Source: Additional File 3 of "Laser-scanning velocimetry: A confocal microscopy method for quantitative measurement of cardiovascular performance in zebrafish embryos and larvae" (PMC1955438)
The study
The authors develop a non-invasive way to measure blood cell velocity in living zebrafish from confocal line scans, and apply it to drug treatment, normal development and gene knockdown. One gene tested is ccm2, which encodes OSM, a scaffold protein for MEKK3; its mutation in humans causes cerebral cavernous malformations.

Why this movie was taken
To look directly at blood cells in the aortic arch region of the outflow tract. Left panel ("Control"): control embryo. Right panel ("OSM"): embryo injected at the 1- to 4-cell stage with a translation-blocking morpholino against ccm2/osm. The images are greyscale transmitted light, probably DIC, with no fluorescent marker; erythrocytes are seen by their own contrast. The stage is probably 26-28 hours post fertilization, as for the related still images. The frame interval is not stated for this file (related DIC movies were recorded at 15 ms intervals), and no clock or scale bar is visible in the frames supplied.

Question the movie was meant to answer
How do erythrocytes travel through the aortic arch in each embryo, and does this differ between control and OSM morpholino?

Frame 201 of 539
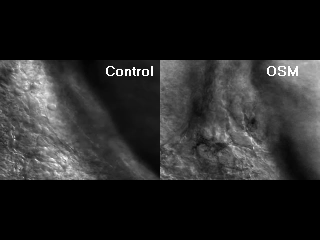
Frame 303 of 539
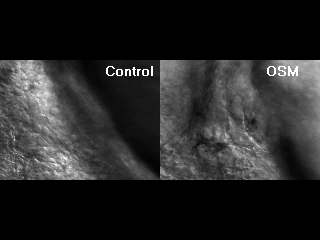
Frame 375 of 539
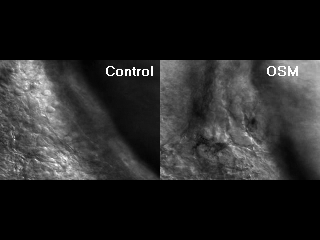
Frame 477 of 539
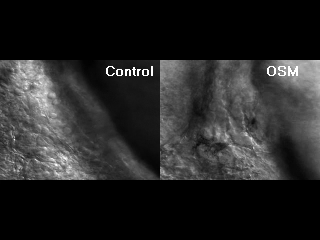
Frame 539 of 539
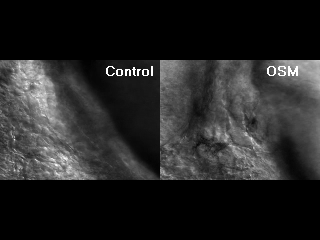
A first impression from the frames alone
Slow, steady cell passage in a side channel close to strongly reversing flow. One erythrocyte-like cell creeps along this path (about 241-360), speeding up before it leaves, and a second follows from about 470, both without visible reversal. Flow this damped so near a pulsing channel suggests a vein, a high-resistance branch or a partly lumenised sprout. Migrating myeloid cells remain possible. The shared path favours a conduit, and the late acceleration suggests that the cell meets a wider or better-connected segment.

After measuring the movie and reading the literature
Slow one-way blood trickle beside a pulsing arch
In one ccm2-knockdown zebrafish embryo, two blood-cell-like cells drift one after the other, slowly and without backing up, along the same narrow path beside the aortic arch, where cells surge back and forth; this is most likely an ordinary low-flow side vessel.

First, the limits. This is two cells in one morphant. No marker, tracer, lumen or matched control view exists, so vessel identity and any role of ccm2 are untested.

What is seen is solid. After subtracting the still background, a compact cell shaded like an erythrocyte enters the bottom of the morphant panel near frame 240, and a second near 468, on the same line. A gate across the path is crossed exactly twice in about 22 beats. Neither cell was ever seen to back up: 57 of 57 tracked steps and, by an independent method, 55 of 55 went forward. The same method on the empty path shows no net motion, and on the arch it does detect reversal.

Three parts of the first account need correcting. Cell 1 does not leave at frame 360; it fades out of focus and reaches the top of the panel near 440, with signal close to noise at 371-384. The flow is not strictly steady: no clear beat effect in two segments, p 0.02 in the third, but pooled it is about 18% with p 0.001. And reversing flow nearby is not a morphant feature: it occurs in this control arch too, and the paper's own day-1 aortic trace dips below zero.

The best reading is erythrocytes in a narrow, nearly empty vessel. Cell 1 advanced about 6 pixels per beat, near one cell diameter, and later about 19. Cell 2 was 9% faster at both matched positions. Crawling white cells would be far too slow on plausible timing, which is assumed. A small vein is simplest, but the beat modulation keeps an arterial branch open. The late acceleration does not show a wider segment: widening alone slows flow, speed higher up is uneven, and only one of the two cells was followed there.

The matching strip beside the control arch is wide enough and shows no such track. That fits a morphant difference, but the view and focus differ and this is one control, so I give it little weight.

The paper uses this movie only for side-by-side versus single-file passage. I have now viewed every figure and PDF; none shows this channel clearly. The faint streak in Figure 4e seems to be on the heart side. Slow single red cells in immature zebrafish veins are known, and ccm2 loss slows flow in a dilated tail vein.

Conclusion: a real but probably ordinary low-flow side vessel, seen in one embryo.

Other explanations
1. Weakly perfused arterial branch or opposite arch / lateral aorta (about 33%). For: roughly parallel to the arch; significant pooled beat modulation. Against: no reversal in 57 steps while the imaged arch reverses. Not excluded.

2. Partly lumenised sprout or blind channel (about 4%). Against: cell 1 crosses the whole panel, over 100 px. Only 1 cell was followed that far.

3. Migrating myeloid cell (about 3%). For: no marker. Against: about one cell diameter per beat (size 7 px by eye), and a second cell repeats it. If the beat is near the paper's day-1 rate of about 130 bpm (read from Fig 3f) and the cell is about 8-10 µm, speed is about 15-20 µm/s, far above crawling (established knowledge; my search found no sourced value).

4. Aliasing hiding fast oscillation (about 4%). For: at the related 15 ms interval and about 130 bpm a beat would hold about 30 images; the file has 6, so images may have been thinned, or the interval was longer. Against: smooth heart signal, and cell steps below one diameter.

5. Compression, drift or splice artefact (<1%). Background is flat around the cells; the empty-path test shows no net motion.

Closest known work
Nearest: PMC5054008 (opened, passages): tracks single red cells in the zebrafish caudal vein plexus at 32 hpf; maximum model inlet speed 60 µm/s taken from videos. Same: slow individual red cells in an immature venous bed. Different: tail, no ccm2 knockdown. What is left as new is only the instance: two cells in one unidentified side path near the arch of one ccm2 morphant.

PMC8175082 (opened, passages): mosaic ccm2 loss gives sluggish flow in a dilated caudal venous plexus at 2 dpf. Same gene, slow flow; different: dilated, cell-packed tail vein.

PMC2773122 (opened, passages): reversing flow before valves form, largest at the AV canal. Makes the neighbouring reversal unremarkable; does not describe this channel.

PMC1955438 (source, opened): same movie; arch constriction only.

PMC5405983 (opened; passages returned did not help). PMC5794256 (search result only): Heg1/Ccm and endocardial flow sensing; no match.

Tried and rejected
Correction to my first draft: the control strip is wide enough. The channel lies 35-49 px from the morphant arch; the control has 47-63 px on that side. No track was found there (99.9th percentile of peak score 4.4, versus 38 in the morphant strip). Different view, focus and brighter texture make this weak evidence of absence, 1 control.

Also rejected: 'no beat modulation' (pooled p 0.001); a smooth acceleration to exit (speed uneven above y 140); energy-centroid tracking, poor when defocused; arch blob sizing in a check (no numbers returned); net direction in the arch (undersampled). Searches found no description of this vessel.

